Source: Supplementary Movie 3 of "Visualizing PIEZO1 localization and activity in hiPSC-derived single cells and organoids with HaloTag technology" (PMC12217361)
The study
The authors used CRISPR to fuse a HaloTag to both endogenous copies of PIEZO1, a mechanically activated ion channel, in human induced pluripotent stem cells (WTC-11 line). They differentiate these cells into several cell types and organoids and image the labelled channel.

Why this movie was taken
It is part of the basic description of the labelled channel in differentiated cells, one of three matching movies (endothelial cell, keratinocyte, neural stem cell). It shows a live neural stem cell derived from the PIEZO1-HaloTag line, with no drug or mechanical stimulus described. The single grey channel is JF646 HaloTag ligand, a fluorescent dye that binds the HaloTag covalently; its signal is not calcium-sensitive. Imaging is by TIRF microscopy, which lights only a thin layer next to the glass, at 37 °C. One panel, acquired at 10 frames per second for 2 min; the printed clock runs from 00:00 to 02:00 min. The file has 360 frames, fewer than 10 per second would give. Scale bar 10 µm.

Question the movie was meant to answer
How is the PIEZO1-HaloTag signal distributed in a neural stem cell, and what, if anything, does it do over time?

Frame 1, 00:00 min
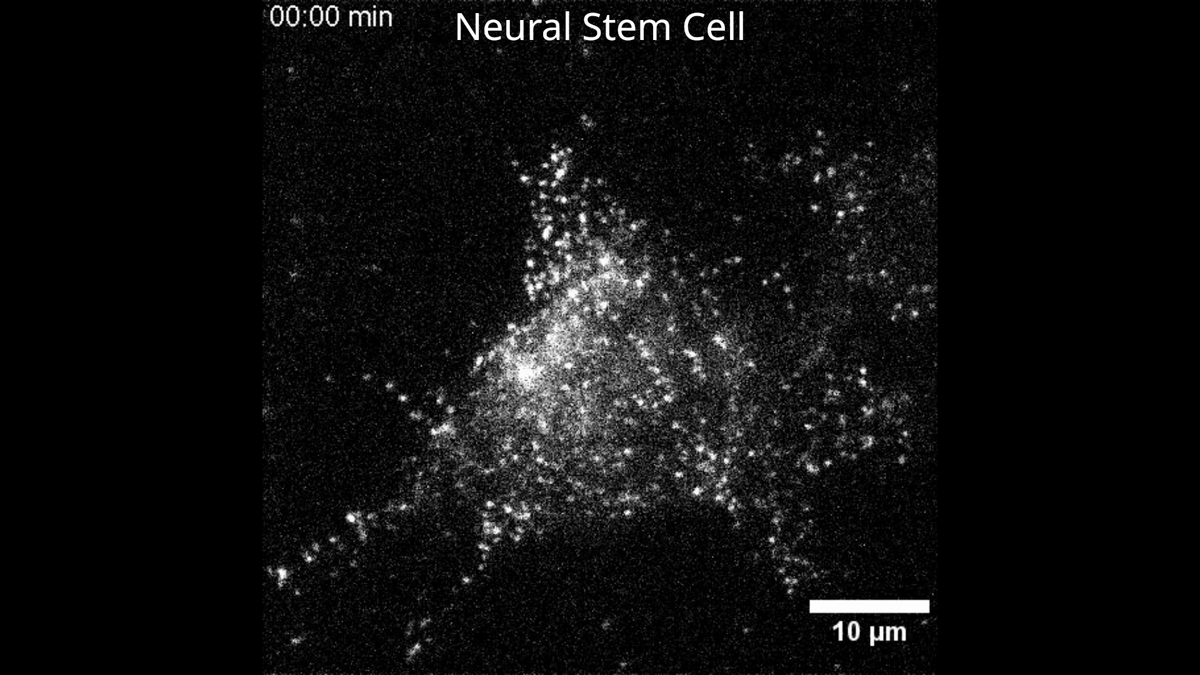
This neural stem cell carries PIEZO1 at its native expression level, as discrete puncta spread over the membrane pressed against the glass. PIEZO1 is a trimer of large, curved subunits that bend the surrounding bilayer. Membrane tension flattens and opens it, admitting cations including calcium, and in neural stem cells other work links this to lineage choice. Since both alleles are tagged, a fully labelled channel could carry three dyes, but a spot this size could be one channel, a small cluster or a vesicle near the membrane. The dye reports where the channel is, not whether it is open; the movie asks whether channels stay put, diffuse or are carried by trafficking in an unstimulated cell.

At the start, the cell is spread and attached, with several tapering processes. Puncta crowd the broad upper process, line the slender ones in single file, and lie more sparsely beneath the cell body, so PIEZO1 reaches the processes as well as the body. The body also has a diffuse haze with one intense patch, probably channel in ER, Golgi or endosomes just above the membrane, though autofluorescence could contribute. Puncta to the right probably belong to neighbouring cells, and isolated spots on bare glass may be stuck dye. Mobility cannot be judged from one frame.

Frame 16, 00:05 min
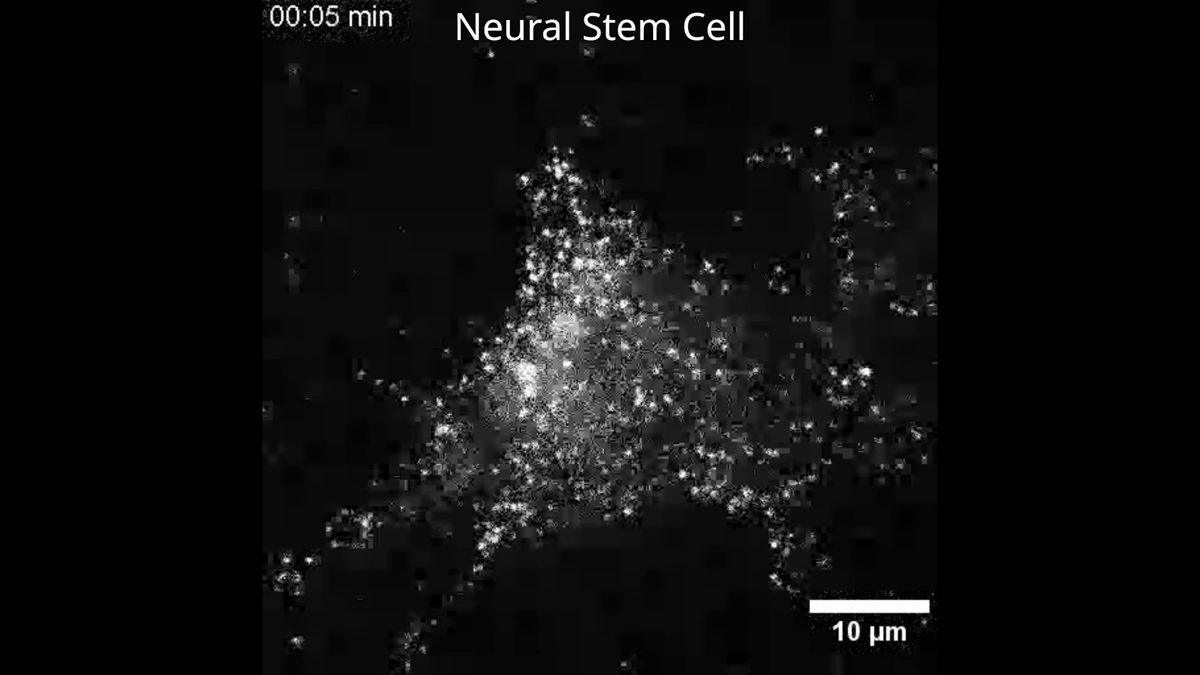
PIEZO1 appears mobile within a cell that is holding its shape: over five seconds the processes and body margin stay put, while most puncta beneath the body and in the broad upper process take up new local arrangements. The isolated spots on bare glass keep their positions, supporting stuck dye and ruling out stage drift as the cause. Puncta shift locally with no shared direction, which suits channels wandering in the membrane. In mouse neural stem cells, PIEZO1 diffuses at about 0.067 µm²/s (PMC6685976), enough to carry a channel roughly a micrometre in this time, about the spacing between neighbours here, so I cannot match the wanderers with confidence. Entry or exit of vesicles could also contribute. Not every punctum wanders: at least one in six stays within about 0.3 µm for the whole five seconds, including a short row to the right of the intense patch.

The intense patch in the body persists, and a second, rounder one brightens by about a fifth beside it from about two seconds onward. This is probably an internal compartment shifting closer to the glass, since new channel synthesis would be far too slow. Video compression blurs weak puncta, so changes in haze or spot number are not reliable.

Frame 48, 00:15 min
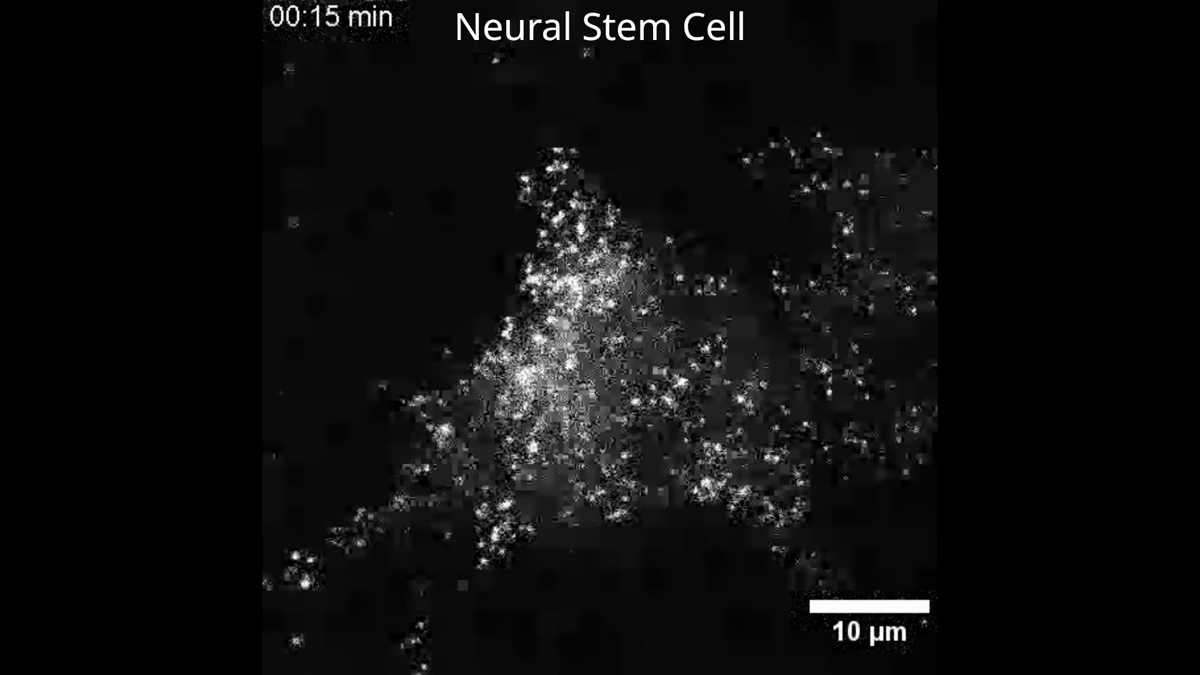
PIEZO1 keeps rearranging while its overall distribution holds. Puncta beneath the body and in the broad upper process take up new positions throughout these ten seconds, yet the process stays crowded, the right side of the body stays sparser, and the cell keeps its outline. Local wandering within a stable membrane would give this; no directed flow or gathering at an edge is visible.

Not all signal moves alike. A bright spot at the base of the left process stays almost in place throughout, as does the first intense patch. The spot may be a channel cluster held by cytoskeleton or adhesions, or a docked vesicle; other work describes PIEZO1 populations with differing mobility. The patch still suits an internal compartment.

The second, rounder patch fades again within seconds, so my earlier reading of a compartment approaching the glass is weaker: it may have come only briefly, or reflect compression. The lower-right process dims abruptly only in the last second or so, probably compression too, so I would not call it retraction.

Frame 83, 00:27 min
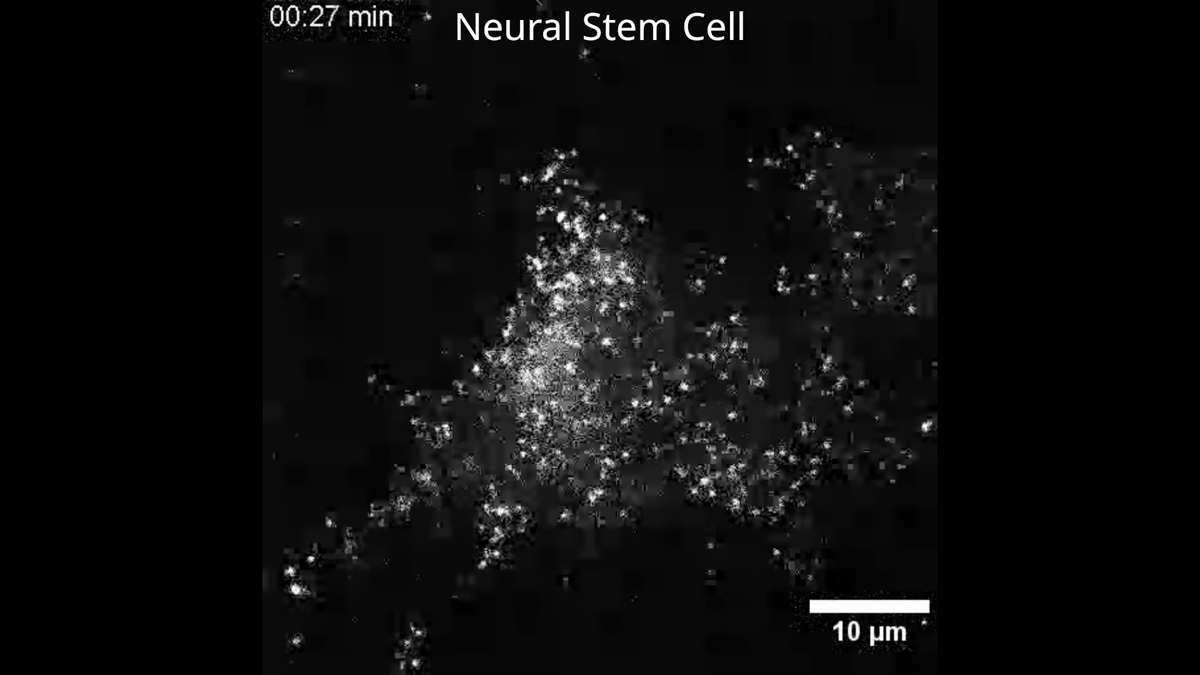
PIEZO1 is still being reshuffled locally, with little net redistribution across the cell. Over these twelve seconds, most puncta beneath the body and in the broad upper process form new arrangements from one moment to the next, yet the crowded left side and the sparser right side persist. Channels wandering independently would do this, because individual positions change while average density holds. Vesicle arrival and removal could also contribute if roughly balanced. One bright punctum in the right of the body appears to wander to and fro over nearly 2 µm, while a short row of three puncta between it and the intense patch stays fixed, each member in its place since the start. No wave or directed stream of puncta appears.

The lower-right process still carries puncta along almost its full length, but its footprint on the glass shrinks by about a fifth, while the long left process loses none. That may be the start of a withdrawal or a slight lift from the glass; flickering of weak puncta by compression hides it in single frames. The intense patch in the body stays put, as a retained internal compartment would. The spot at the base of the left process also remains, little changed in brightness, as expected of an anchored site.

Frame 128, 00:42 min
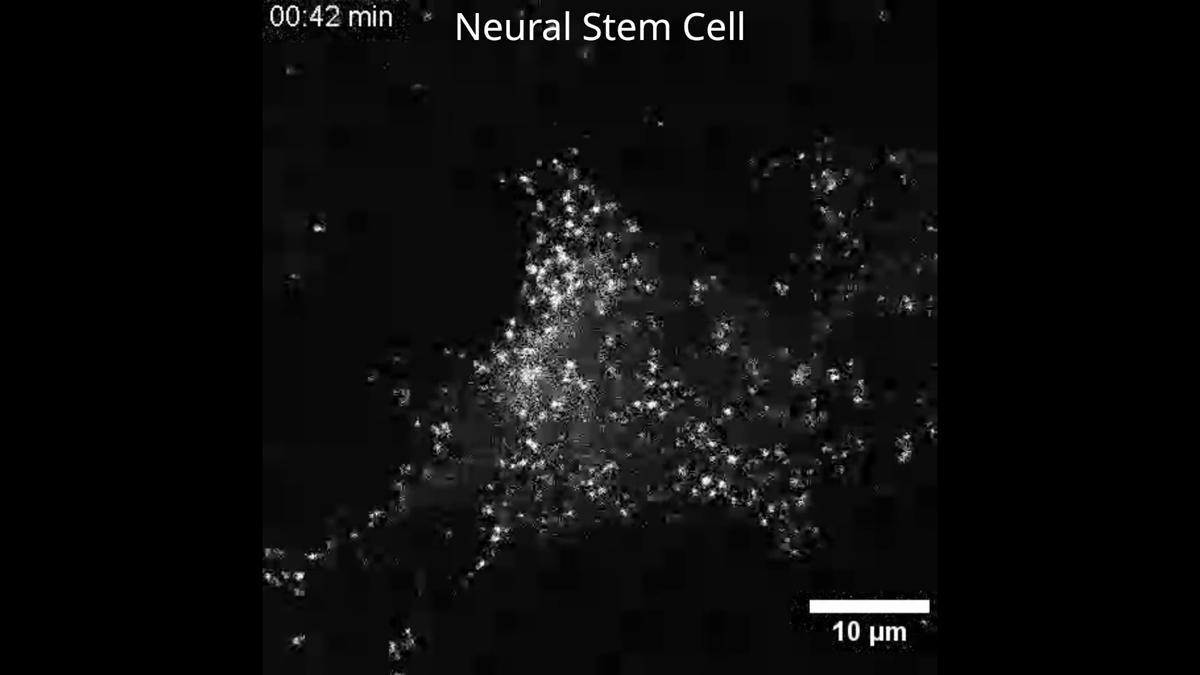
The cell begins to withdraw its lower-right process while PIEZO1 sorts into channels that wander and others that barely move. The process shortens by about 1.6 µm in fifteen seconds and its footprint falls by about a third, emptying from the tip inward. Bleaching would dim it along its whole length, and the long left process shortens far less, so retraction or peeling from the glass is the better reading; TIRF cannot separate these two.

In the right of the body, the bright punctum that had been wandering stops at about 00:29 and then stays within a few tenths of a micrometre. This looks like a channel or small cluster passing from the mobile to the held state, by tethering, entry into a confining domain, or docking if it is a vesicle. Other sites hold throughout: a spot beside the intense patch, one near the lower-right margin, the base of the left process, and the short row to the right of the patch. Wandering puncta pass close to that row at about 37–40 s without displacing it.

Puncta in the short lower process end in a single file reaching farther out, probably channels occupying an existing thin extension, though slight growth is possible. The upper tip keeps its extent and its puncta.

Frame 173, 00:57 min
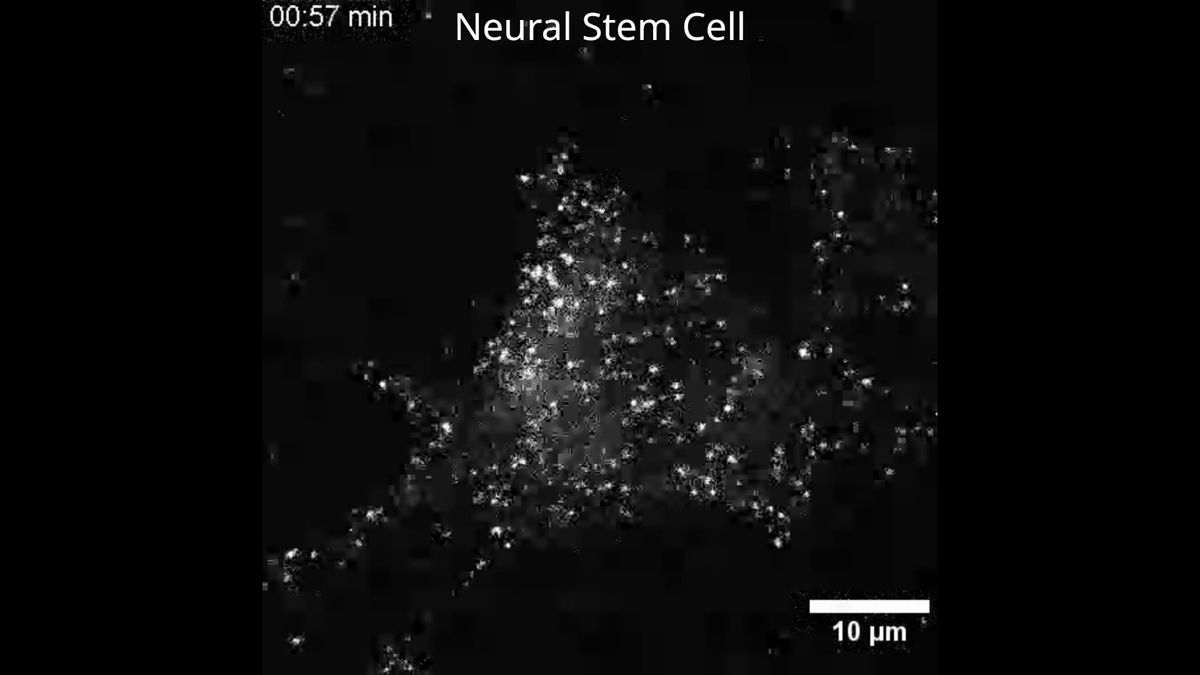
The cell is changing its footprint on two sides while PIEZO1 keeps its two kinds of behaviour. The lower-right process withdraws by another micrometre or so and has lost over half of its contact area since 00:27. On the opposite side, the slender upper branch on the left fills with puncta from about 00:46 and roughly doubles in area by the end. Since the wider signal reduces at the same time, this gain is not a labelling effect; the branch probably broadens or settles onto the glass along the thin thread already there, carrying its channels with it.

Most puncta still change places, while a few sites hold. The spot beside the intense patch stays put for another fifteen seconds, as do the spot near the lower-right margin and the bright spot farther right. The short row to the right of the patch, about 2.5 µm long, also keeps its place: two of its members stay individually fixed and bright, while the third weakens. Channels confined beside one another would look like this, perhaps near an adhesion or on cortical actin.

Puncta in the broad upper process and the patch dim by 15–20% at about 00:49–00:53. Bleaching, compression or slight lift from the glass could explain this without channel removal.

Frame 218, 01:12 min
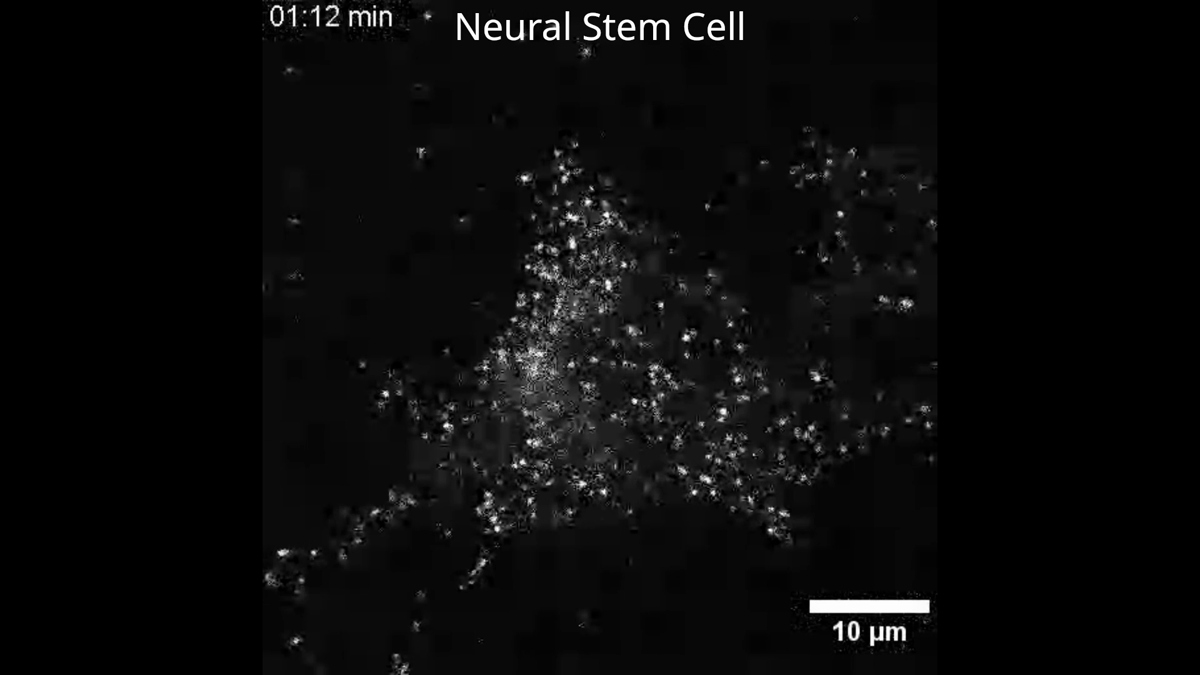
The cell pauses its change of shape and PIEZO1 keeps the same two behaviours for another fifteen seconds. The lower-right process holds near its shortened length, and the branch on the left stays broad, so neither change reverses; a process that had merely flickered in the image should have come back.

The short row of puncta right of the intense patch keeps its place while puncta around it rearrange. It dims by about a quarter by 01:10, but its two main members remain where they were, which favours confinement over chance encounters. The bright spot farther right in the body, now held for over forty seconds, shifts by only about half a micrometre, and the spot at the base of the left process is again in place, over a minute since the start. Adhesions, cortical actin or docked vesicles could hold these channels; with no second marker, I cannot choose among them.

Signal in the broad upper process levels off until about 01:07 and then declines slowly, without a real recovery, as gradual bleaching would produce. The short lower process keeps its file, including a spot near its base that has not moved since the start, and does not clearly lengthen, which fits channels sitting in an existing extension.

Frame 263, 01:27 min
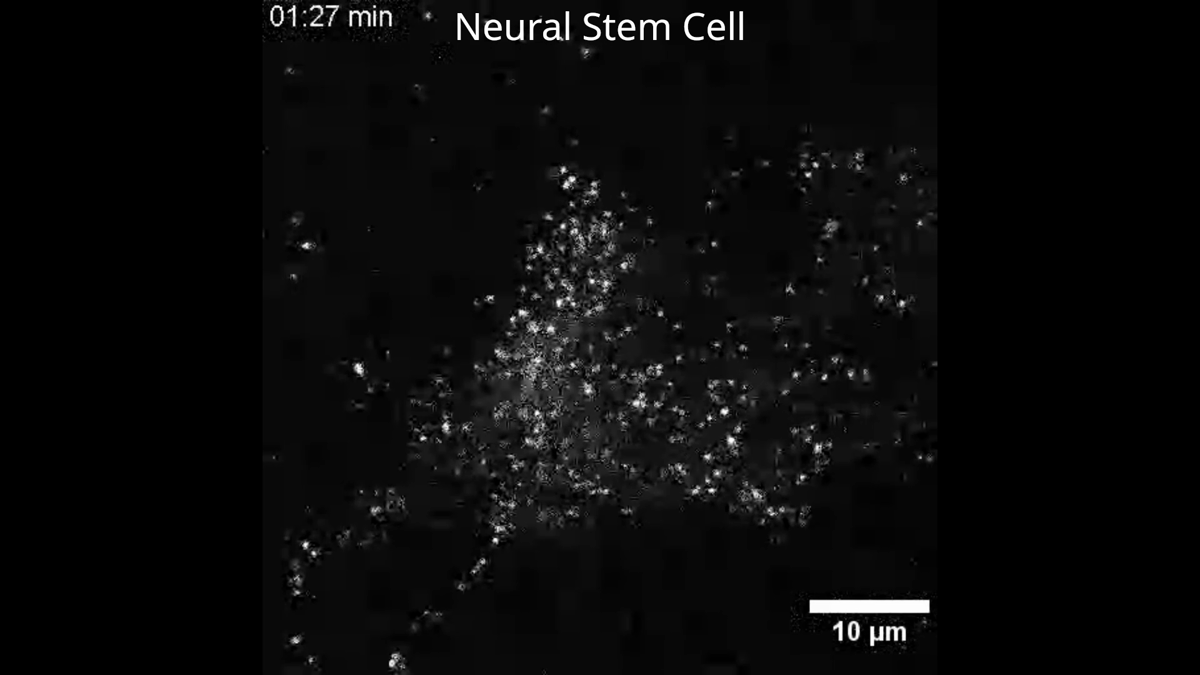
The cell now withdraws its upper tip as well. From about 01:14 the tip loses some 40% of its contact area and its populated edge falls back by nearly 2 µm, leaving a few isolated spots beyond it. A bright spot that had held at the tip's left shoulder since the start vanishes at about 01:14, just as the withdrawal begins. One dye bleaching in a single step or release of an anchored channel could each do this, and the coincidence is only suggestive. The lower-right process gives up almost another micrometre, while puncta in the branch on the left spread farther out by about 01:20. Loss at two corners and gain at a third suggest a cell remodelling its attachments rather than uniform bleaching.

Under this, PIEZO1 still wanders across most of the membrane, and held sites stay firm. The bright spot farther right in the body stays within a few tenths of a micrometre for all fifteen seconds. A freely diffusing channel should have drifted farther, so tethering, tight confinement or a docked vesicle is more likely. The spot at the base of the left process and the row right of the intense patch also remain.

Puncta beyond the short lower process line up with it toward the bright signal farther out. Similar spots lay there earlier, so it is probably a longer, thin existing process rather than growth.

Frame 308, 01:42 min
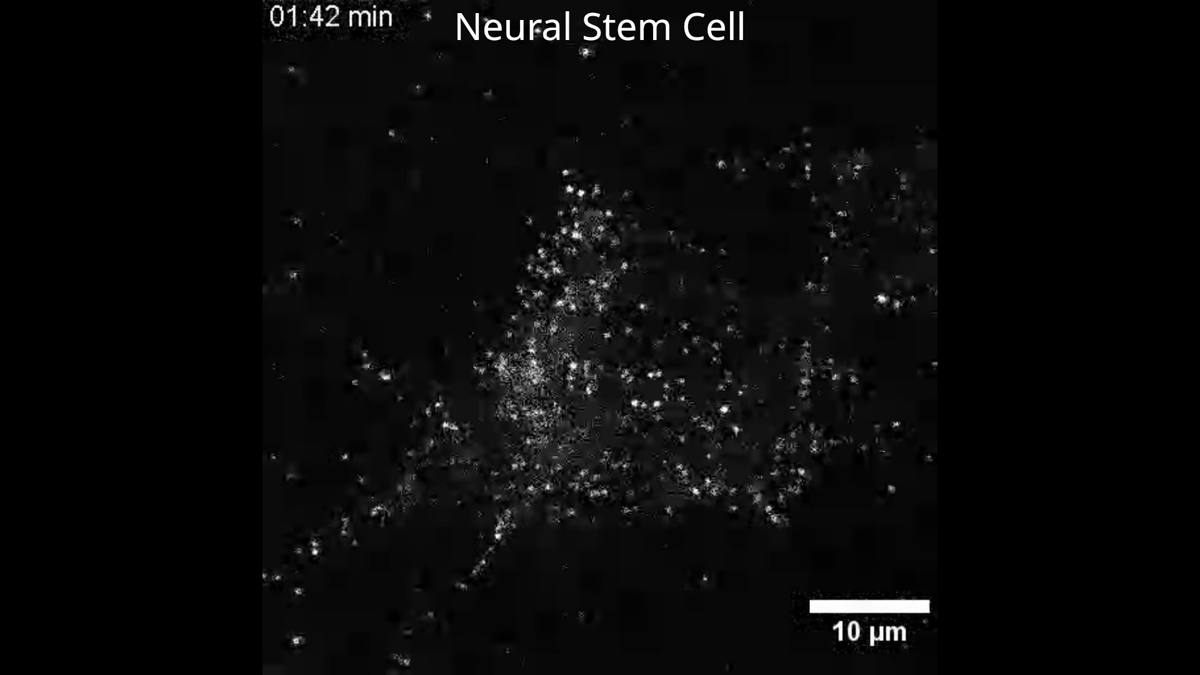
The cell continues to trade contact with the glass, and PIEZO1 is held at new as well as old sites. The lower-right process loses about another micrometre and is now a stub, the upper tip stays withdrawn and shrinks slightly more, and on the left the branch spreads while puncta also appear along the formerly empty margin between it and the long left process. Membrane spreading on one side while other corners retract is what a cell shifting its adhesions would do, though two minutes is too short to call it migration.

The bright spot farther right in the body is almost exactly where it was, now for over a minute, and the spots beside the intense patch and at the base of the left process also hold. Right of the patch, the long-held row resolves clearly, and a second row just above it, where puncta had been jostling, settles from about 01:39. A further wandering punctum, above the rows toward the upper-right margin, slows and stops at about 01:38. These look like further channels or small clusters passing into the held state. Cortical actin or adhesions could impose that, but neither is labelled.

Signal beyond the short lower process weakens by 01:42 while its nearer file remains.

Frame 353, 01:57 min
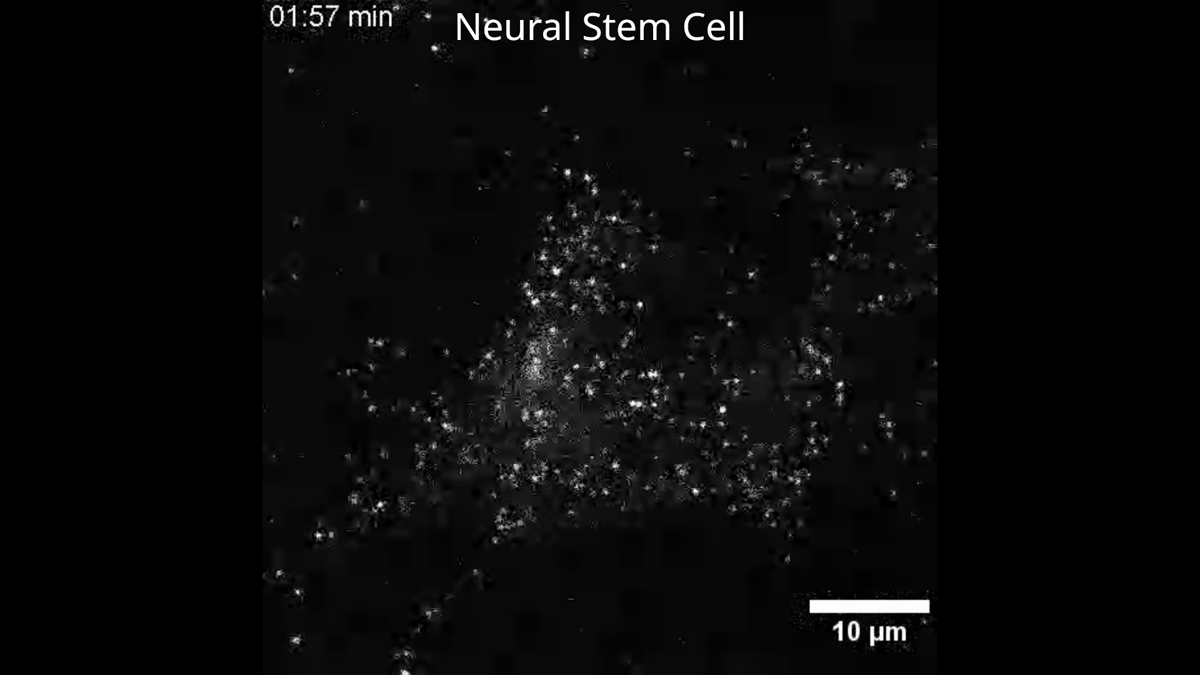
PIEZO1 gathers where the right of the body meets its neighbour, the clearest local redistribution in the movie. Signal there more than doubles between about 01:42 and 01:50 and stays high, against the general dimming. Channels could be collecting at a contact or adhesion, or the membrane there could be settling onto the glass; it may belong to the neighbour, and no membrane marker separates these.

Elsewhere most channels wander and some sites hold. Right of the intense patch, the two short rows stay in register for all fifteen seconds although individual puncta brighten and fade, as expected if separate channels are confined by a lasting structure, perhaps cortical actin or adhesions. The bright spot farther right barely moves, now for almost a minute and a half, and the spot above the rows also holds. Docked vesicles remain possible.

The outline is no longer that of the start: the lower-right process remains a stub and the upper tip stays drawn in, while the branch on the left keeps its spread. The short lower process loses much of its near file at about 01:48–01:50, including a spot that had held near its base since the start, leaving puncta grouped at the base and a sparse line farther out. Bleaching or release of held channels fits this better than wandering in and out. This dye cannot show whether held or wandering channels are open.

